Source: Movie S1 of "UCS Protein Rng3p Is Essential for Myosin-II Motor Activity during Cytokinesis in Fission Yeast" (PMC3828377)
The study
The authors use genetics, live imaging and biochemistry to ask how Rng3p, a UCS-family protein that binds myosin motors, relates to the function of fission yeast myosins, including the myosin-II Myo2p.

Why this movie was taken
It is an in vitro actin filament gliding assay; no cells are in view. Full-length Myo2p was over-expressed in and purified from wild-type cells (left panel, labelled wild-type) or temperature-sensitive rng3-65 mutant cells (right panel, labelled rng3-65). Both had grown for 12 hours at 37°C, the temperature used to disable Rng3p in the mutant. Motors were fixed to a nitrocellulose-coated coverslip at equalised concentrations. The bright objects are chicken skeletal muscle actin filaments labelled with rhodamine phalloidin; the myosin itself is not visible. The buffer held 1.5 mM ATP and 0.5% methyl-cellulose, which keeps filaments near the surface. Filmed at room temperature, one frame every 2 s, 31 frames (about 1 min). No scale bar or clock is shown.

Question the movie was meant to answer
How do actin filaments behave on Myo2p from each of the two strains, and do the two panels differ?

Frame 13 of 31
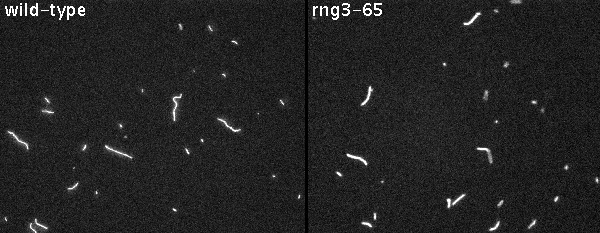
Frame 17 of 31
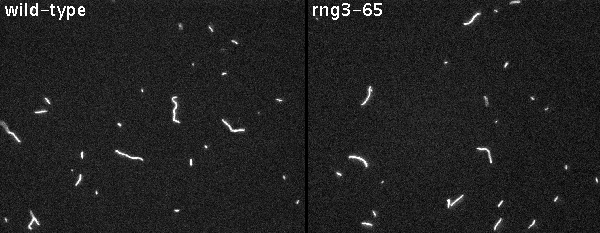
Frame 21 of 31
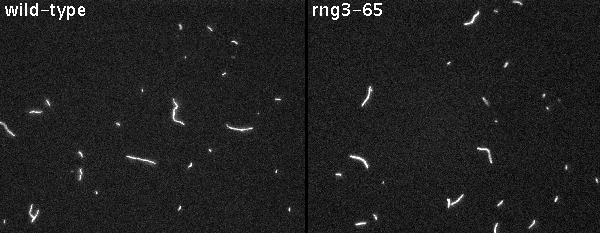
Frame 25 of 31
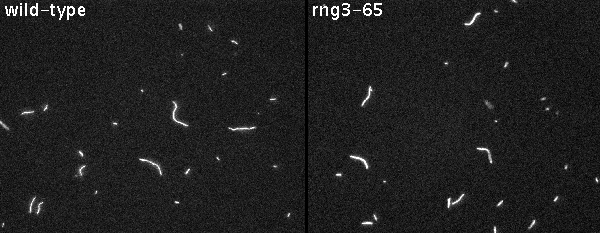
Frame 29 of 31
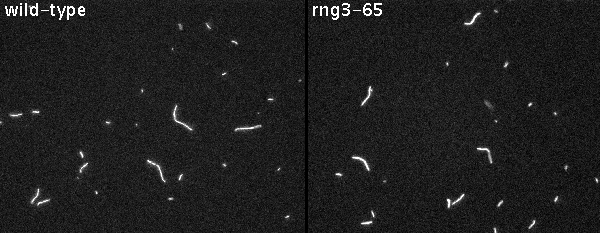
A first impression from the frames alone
A short filament appears to join the lane another filament used about 15-20 s earlier, and speeds up on it. In the frames, the hairpin filament completes a clockwise U-turn and glides toward the left edge. Its smaller neighbour barely moves from about frame 9 to 21. It then makes its own clockwise turn and ends on nearly the same line, within about one filament width, heading the same way. By eye it is several-fold faster on that line than during its pause. Coincidence is the simplest explanation. More interesting guesses are a strip with more active or fewer braking heads, or a surface altered by the first filament, for example weakly held dead heads stripped away or flexible Myo2p tails left oriented. The notes describe the hairpin turn but not this shared lane.

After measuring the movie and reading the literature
Two actin filaments share a path, probably by chance
In one case (1 pair among 15 moving filaments) a short actin filament glided along a stretch of surface that another had crossed 13-19 seconds earlier, but such an overlap turns up in 3-26% of random placements of the same tracks, its speeding up began before it reached the stretch, and a much denser movie shows no clear tendency to reuse old paths.

Can an actin filament gliding on fission yeast myosin-II leave a better road for the next? The tests that would settle it, imaging the myosin and filming many full-length events, cannot be run here. The tests that can be run do not support it.

Seen: in 1 pair among 15 moving wild-type filaments, the small neighbour of the hairpin filament nearly stops in frames 9-20 (0.37 px/frame), turns, and in frames 26-29 lies within 0.06-0.65 px of the path its neighbour used 13-19 s before. In frames 26-31 it runs at 2.90 px/frame.

The lane did not evidently cause the speed. The rise is gradual and already under way while the filament is 2-3 px off the path. The leader crossed the same stretch at only 1.77 px/frame, yet ran at 2.81 when the follower ran at 2.90, on surface not used by any visible filament in frames 1-20 (0 of 113 leading pixels). Other filaments swing from near rest to 2-3.5 px/frame with no earlier track beneath them.

Chance can place it there. Randomly moved tracks match or beat the overlap in 15% of trials anywhere and 7% near the original position. Varying the distance limit and direction rule gives 3-26%. The strictest local matches, 3-5%, count somewhat against me, but the pair was picked by eye.

It does not clearly repeat, in 0 of 1 other movies. In Movie S2 (median 284 objects per frame) arrival on surface used 16-24 s before is 1.00-1.03 times local expectation. A small excess at 10-14 s (1.06-1.15) is against my reading at first sight; it disappears when the same filament's own history is removed (0.86-0.93), without a consistent gain in alignment. Steps on visited and unvisited surface are equal (5.17 px, n=367 and 441). Artificial followers in 10% of patches are detected clearly (1.71 raw; 1.39 with own history removed), but 5% only weakly, so rare reuse is not excluded. S2 is also described inconsistently as S1 or full-length motors, and is denser.

The paper reports average speeds only. Intermittent gliding on surfaces with strongly binding heads is known (PMC5524339), as is the persistent random walk of single filaments (PMC5489493). What is left as new is one overlap that chance can explain. Why the filament paused is untested; sparse or braking heads are an inference.

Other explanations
1. Fixed strip with more active or fewer braking heads (about 6%). For: both filaments move steadily along it; strict local chance 3-5%. Against: leader only 1.77 px/frame there; follower already accelerating before entry. Needs labelled Myo2p, which cannot be tested here.

2. Surface altered by the first filament (about 2%). For: second passage faster than first at the same place (2.90 against 1.77). Against: leader equally fast on unused surface at that time; no visited-surface speed gain in S2; the chamber was pre-washed with 1 uM unlabelled actin, which blocks dead heads.

3. Direct contact or steering (about 2%). For: the two masks merge at frame 13. Against: they are well separated during the shared stretch; a lower-left pair (1 of 1 examined) crosses and parts without adopting one another's path.

4. Artefact such as drift or repeated frames: excluded where measurable.

5. Uneven frame timing producing a common speed rise: not seen; mean pair correlation of speed 0.01, this pair 0.12. The near-equal late speeds of the two filaments are therefore probably coincidental too.

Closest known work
Nearest: PMC5524339 (opened, keyword passages). A trace of strongly bound mutant myosin makes actin glide intermittently, and faster when moving. Same: stop-and-go with fast runs. Differs: skeletal HMM, deliberate mutant, no path reuse. Left over here: one shared path, not above chance.

PMC6494787 (opened, passages): dead heads and blocking actin alter the motile fraction; no lanes.

PMC5489493 (opened, passages): dilute actin filaments follow a persistent random walk with persistence about one filament length; collisions turn them only slightly. No surface memory in the passages read.

PMC6510761 and PMC8866476: titles and abstract openings only. Kinesin trails are a remembered lead my searches did not find.

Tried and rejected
Phase-correlation drift gave false peaks on later wild-type frames; stuck specks and the mutant panel were used. The first offset script crashed on a track with a missing frame, so offsets stop at frame 29; tracks were interpolated afterwards. Visited-against-unvisited speed in the main movie had n=1 against 25 and is uninformative. The raw S2 ratio at 36 s is below 1 (0.91), and the own-history-removed ratios are all below 1; I do not read these as avoidance, because the correction may be biased. Pixel size is not given, so speeds are in px/frame.

